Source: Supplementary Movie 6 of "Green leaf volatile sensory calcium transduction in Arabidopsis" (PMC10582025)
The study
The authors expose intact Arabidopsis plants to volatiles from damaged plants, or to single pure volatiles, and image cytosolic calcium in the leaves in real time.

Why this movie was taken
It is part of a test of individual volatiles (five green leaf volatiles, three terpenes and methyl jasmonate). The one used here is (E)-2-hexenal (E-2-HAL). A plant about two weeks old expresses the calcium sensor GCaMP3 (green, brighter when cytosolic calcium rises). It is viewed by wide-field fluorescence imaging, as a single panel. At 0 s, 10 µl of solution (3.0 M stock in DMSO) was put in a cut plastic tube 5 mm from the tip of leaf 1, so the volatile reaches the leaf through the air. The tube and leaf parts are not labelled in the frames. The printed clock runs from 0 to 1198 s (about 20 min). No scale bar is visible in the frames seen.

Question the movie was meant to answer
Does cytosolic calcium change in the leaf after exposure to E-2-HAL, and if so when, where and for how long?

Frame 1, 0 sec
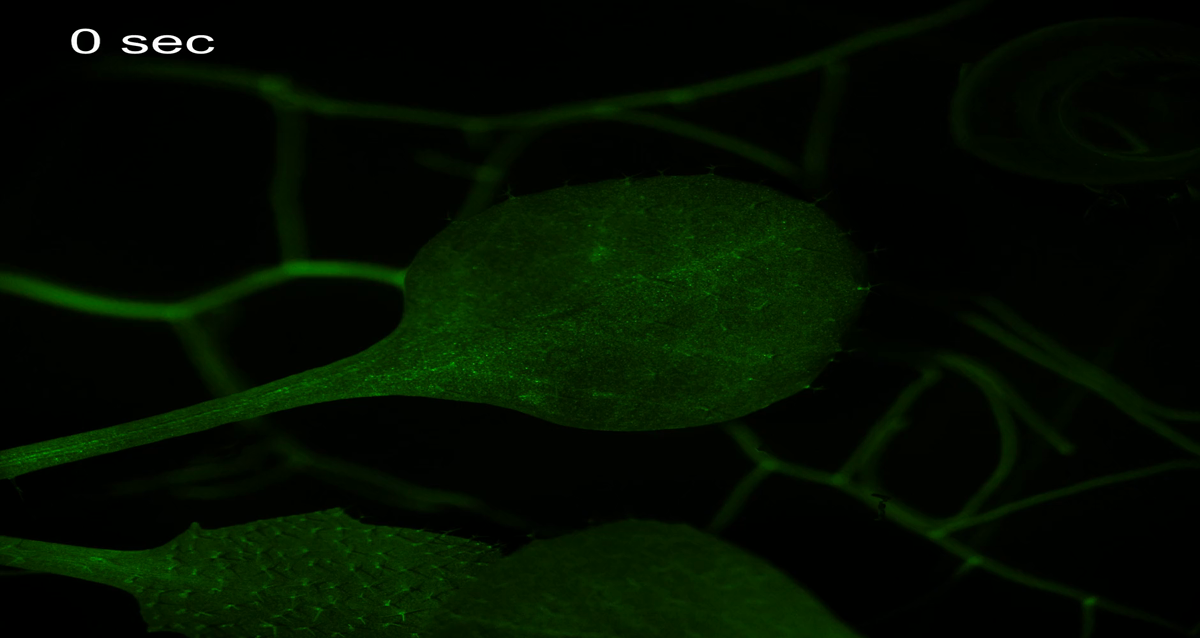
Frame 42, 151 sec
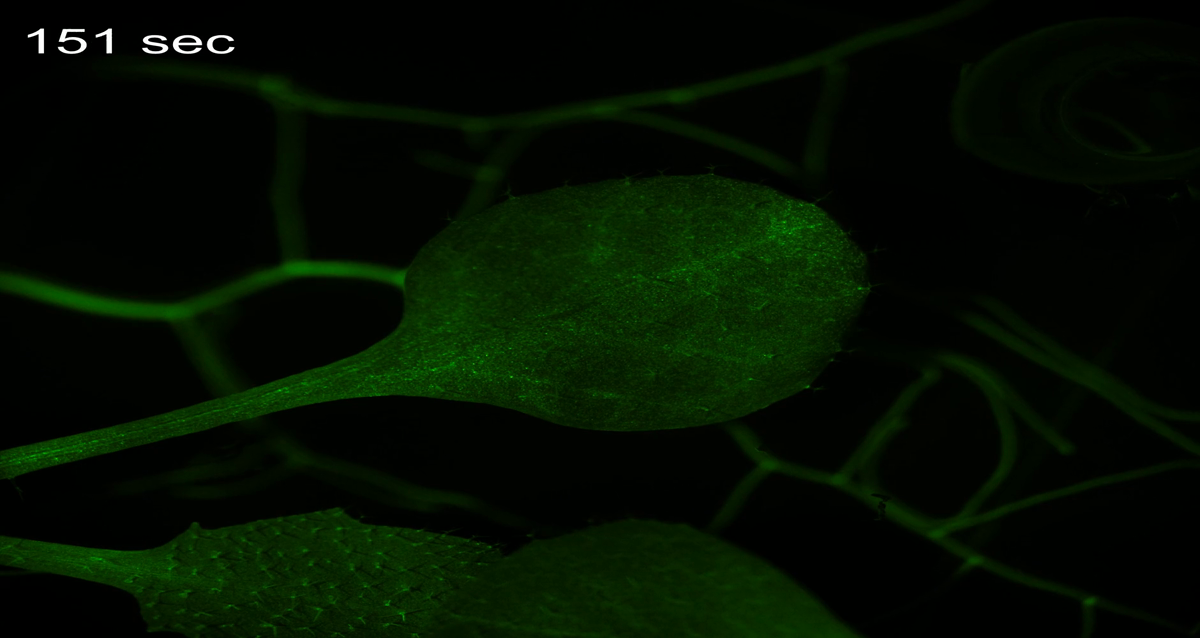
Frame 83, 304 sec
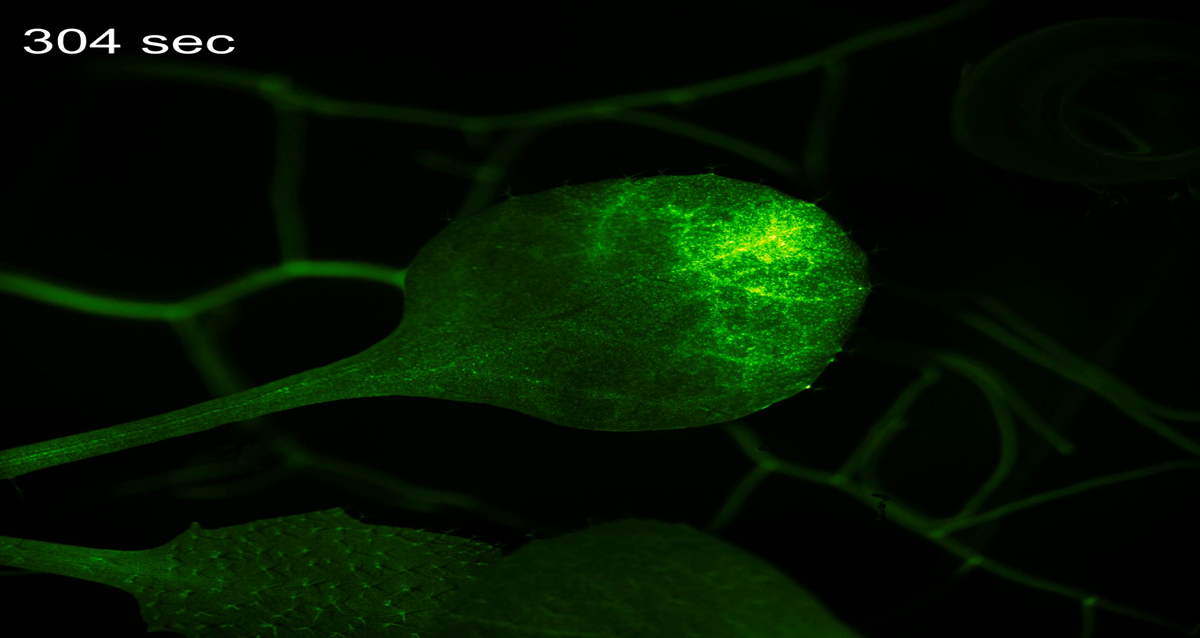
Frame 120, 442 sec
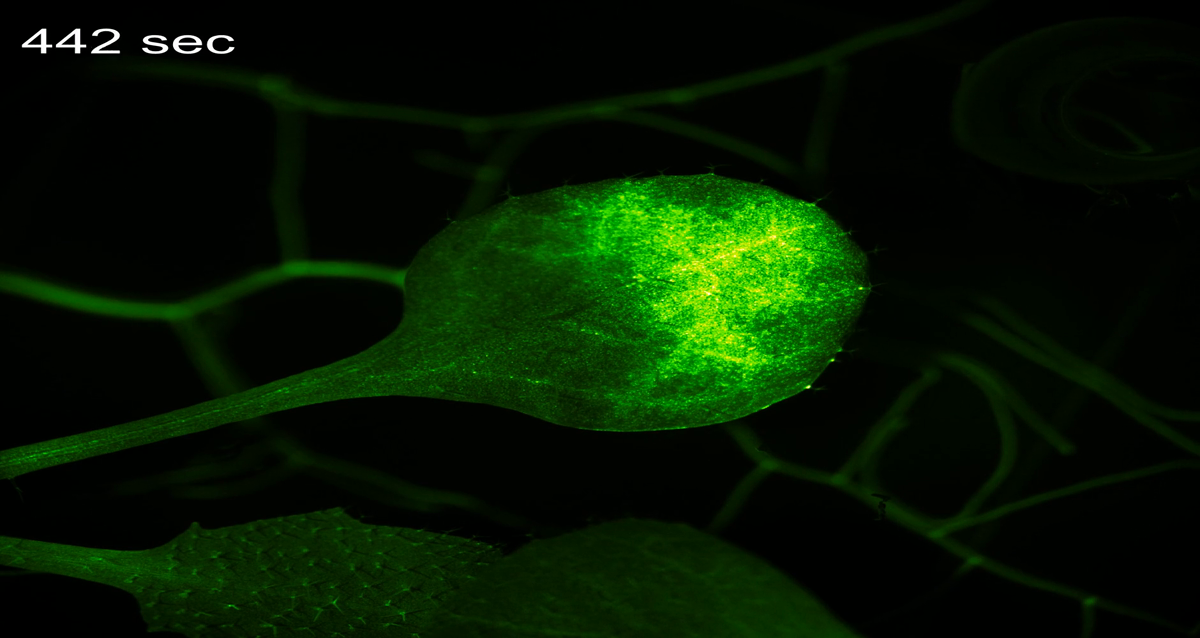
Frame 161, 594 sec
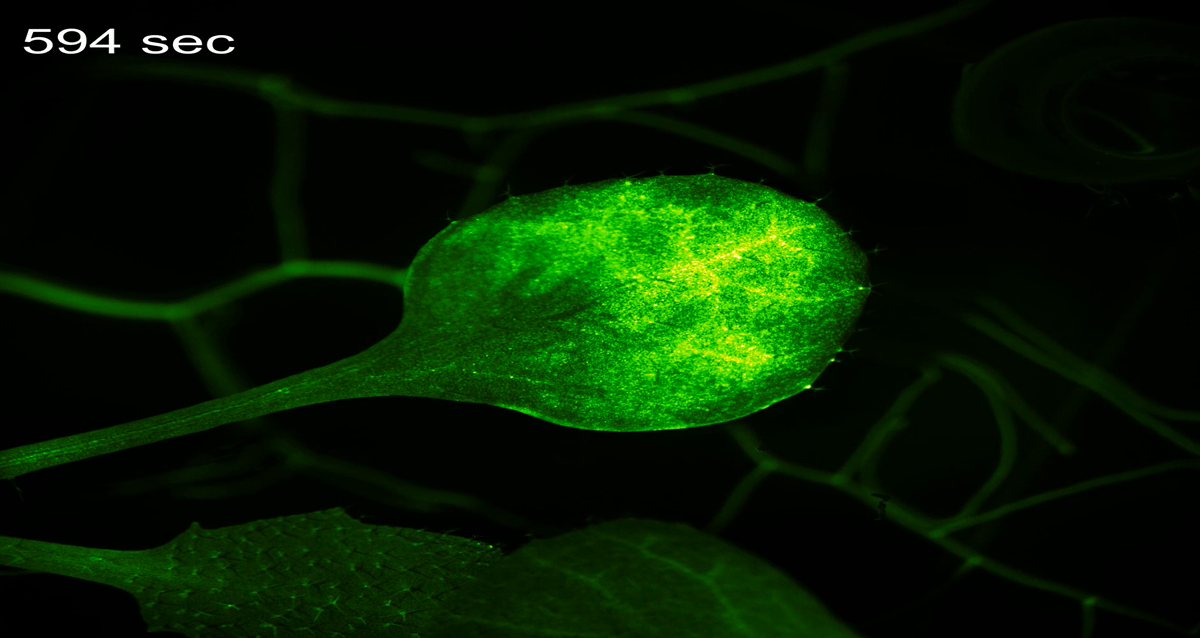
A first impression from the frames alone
A spot already bright at 0 s fades, then its site becomes a second early centre of the response. Seen in frames: a compact spot stands out at 0 and 34 s, weakens by about 68 to 99 s, and is faint until about 200 s. From about 238 to 272 s an arc through or beside the same place brightens while darker tissue still separates it from the main patch at the tip. It later seeds the tube-side flank. The notes treat the starting speckles as nearly fixed and the arc as unexplained. Inference: the spot was a calcium transient already decaying (from handling, touch or light onset), and that tissue or vein junction was primed, leaky or slightly injured, so it crossed threshold early. A locally high uptake site is an alternative. The spatial match could be chance in a single leaf.

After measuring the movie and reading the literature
Fading leaf calcium spot does not respond early
A small patch of leaf was already bright when recording began and faded within about 90 seconds, but when the volatile response arrived this patch switched on in step with the tissue around it, so it was not a second starting point.

Some tests the claim needs cannot be run: there is no recording before exposure, no replicate E-2-HAL movie and no view of damage or stomata at the site. The test that can be run, whether the faded spot starts before its surroundings, came out against the claim.

The fade is real, in one spot on one leaf. The patch at 598,253 px loses about 10% of its signal in about 90 s and then holds steady, while tissue beside it, the midrib, petiole and another leaf stay flat. The image does not move, so drift, focus and general bleaching are poor explanations. Most of its contrast is permanent: after fading it is still about half as bright again as its surroundings. A second patch on the leaf fades more and three others rise; three fading spots and a rising one occur in the Z-3-hexenal movie. Small local calcium changes, spontaneous or from handling, are the simplest reading; the cause is untested.

The link to the later response fails for this spot. The flank arc brightens first nearer the margin, and the signal reaches the spot from that side. Under three baselines the spot starts between one frame before and six frames after its ring, within the spread of 200 random sites. More than half of the tissue at the same estimated distance from the tube starts earlier, and the arc itself is not unusually early for its distance. It looks like a centre because an equal fractional rise on a brighter patch gives a larger grey-level change: in absolute units it does pass 20 levels four frames before its ring.

Across the five faded spots in two movies, one is earlier than its ring, two are level to slightly late, including this one, and two are later; only one of the late ones is outside the random-site range. The early one, on a young leaf of the Z-3-hexenal movie, speaks against a blanket denial of priming, so none is made. Spots already rising do tend to lead, but their early rise is itself counted as onset; with a later baseline one of the two in this movie still leads.

The source paper shows this leaf in Fig. 3b without marking the spot, and Fig. 4b shows another leaf. The nearest known work is touch-evoked local calcium around trichomes (PMC8904797); background transients are allowed for in a GCaMP3 protocol (PMC5614317). The fading spot is best read as an ordinary background event, and the 'second centre' as a coincidence of position and brightness.

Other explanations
Priming, leak or injury making the spot respond early: about 5% for this spot. Against: 0 of 3 baselines give a lead beyond 1 frame; 531,398 faded more and is late by about 20 frames. For: 139,191 in Movie 5 is early, on a young leaf still dimming as a whole and without its own null. Local high uptake: about 5%, same evidence; damage or stomata at the site cannot be inspected. Bleaching or focus as the cause of the fade: about 10%; against, other bright structures stay flat and some spots rise. Touch-evoked transient at a trichome base: about 30% for the cause; known in kind (PMC8904797) but no trichome identified at the spot. Spontaneous transient: about 40%. Separate point: spots that are already RISING lead their ring when the baseline is taken at the start (3 of 4 at every threshold: 535,250, 612,394, 533,371; 479,346 leads only at 0.1), but that is partly circular because the early rise itself counts as onset. With the later baseline 535,250 still leads by 8-10 frames and 612,394 does not.

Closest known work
PMC8904797 (opened, passages) is nearest: brushing or flicking a trichome makes local GCaMP3 calcium rises around it; same sensor and local kind of event; differs in deliberate touch and no volatile afterwards. PMC5614317 (opened, passages): GCaMP3 protocol warning of touch-evoked rises and discarding pairs whose untreated leaf exceeds dF/F 0.2, so background transients are known. PMC10582025 (source, opened in passages): same movie; reports the front, not the spot. PMC10511701 (opened, passages): leaf-tip touch raises calcium from trichomes. PMC13150291 (opened): spontaneous guard-cell oscillations, single cells only. PMC13323021 (opened, passages): volatile-evoked signals in receivers; nothing on prior spots there. What is left as new: only the unanswered question whether baseline spots predict later timing; these data give no consistent answer (1 early, 2 level to slightly late, 2 late of 5).

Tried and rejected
My first draft said 0 of 2 other faded spots were early; it left out two faded spots on Movie 5's young leaf. Retested all five with each trace's own minimum as baseline (spot/ring onset at dF/F 0.1, 0.2, 0.3): main 65/59, 70/68, 75/74; 531,398 113/92, 128/109, 138/118; 407,166 45/38, 49/43, 51/48 (inside Movie 5's null, which reaches +17); 150,172 92/94, 103/103, 116/114; 139,191 87/100, 97/116, 101/130 (early). The late after-effect idea was cut accordingly. Local baseline brightness vs onset residual: -0.04; pixels that faded more than 3 levels: mean residual -0.8 frames, SD 3.6. Saturation under 1% at the spot. Movies 1 and 7 could not serve as quiet controls. Not possible here: pre-exposure recording, replicates of E-2-HAL, site inspection. The first script failed on an import.

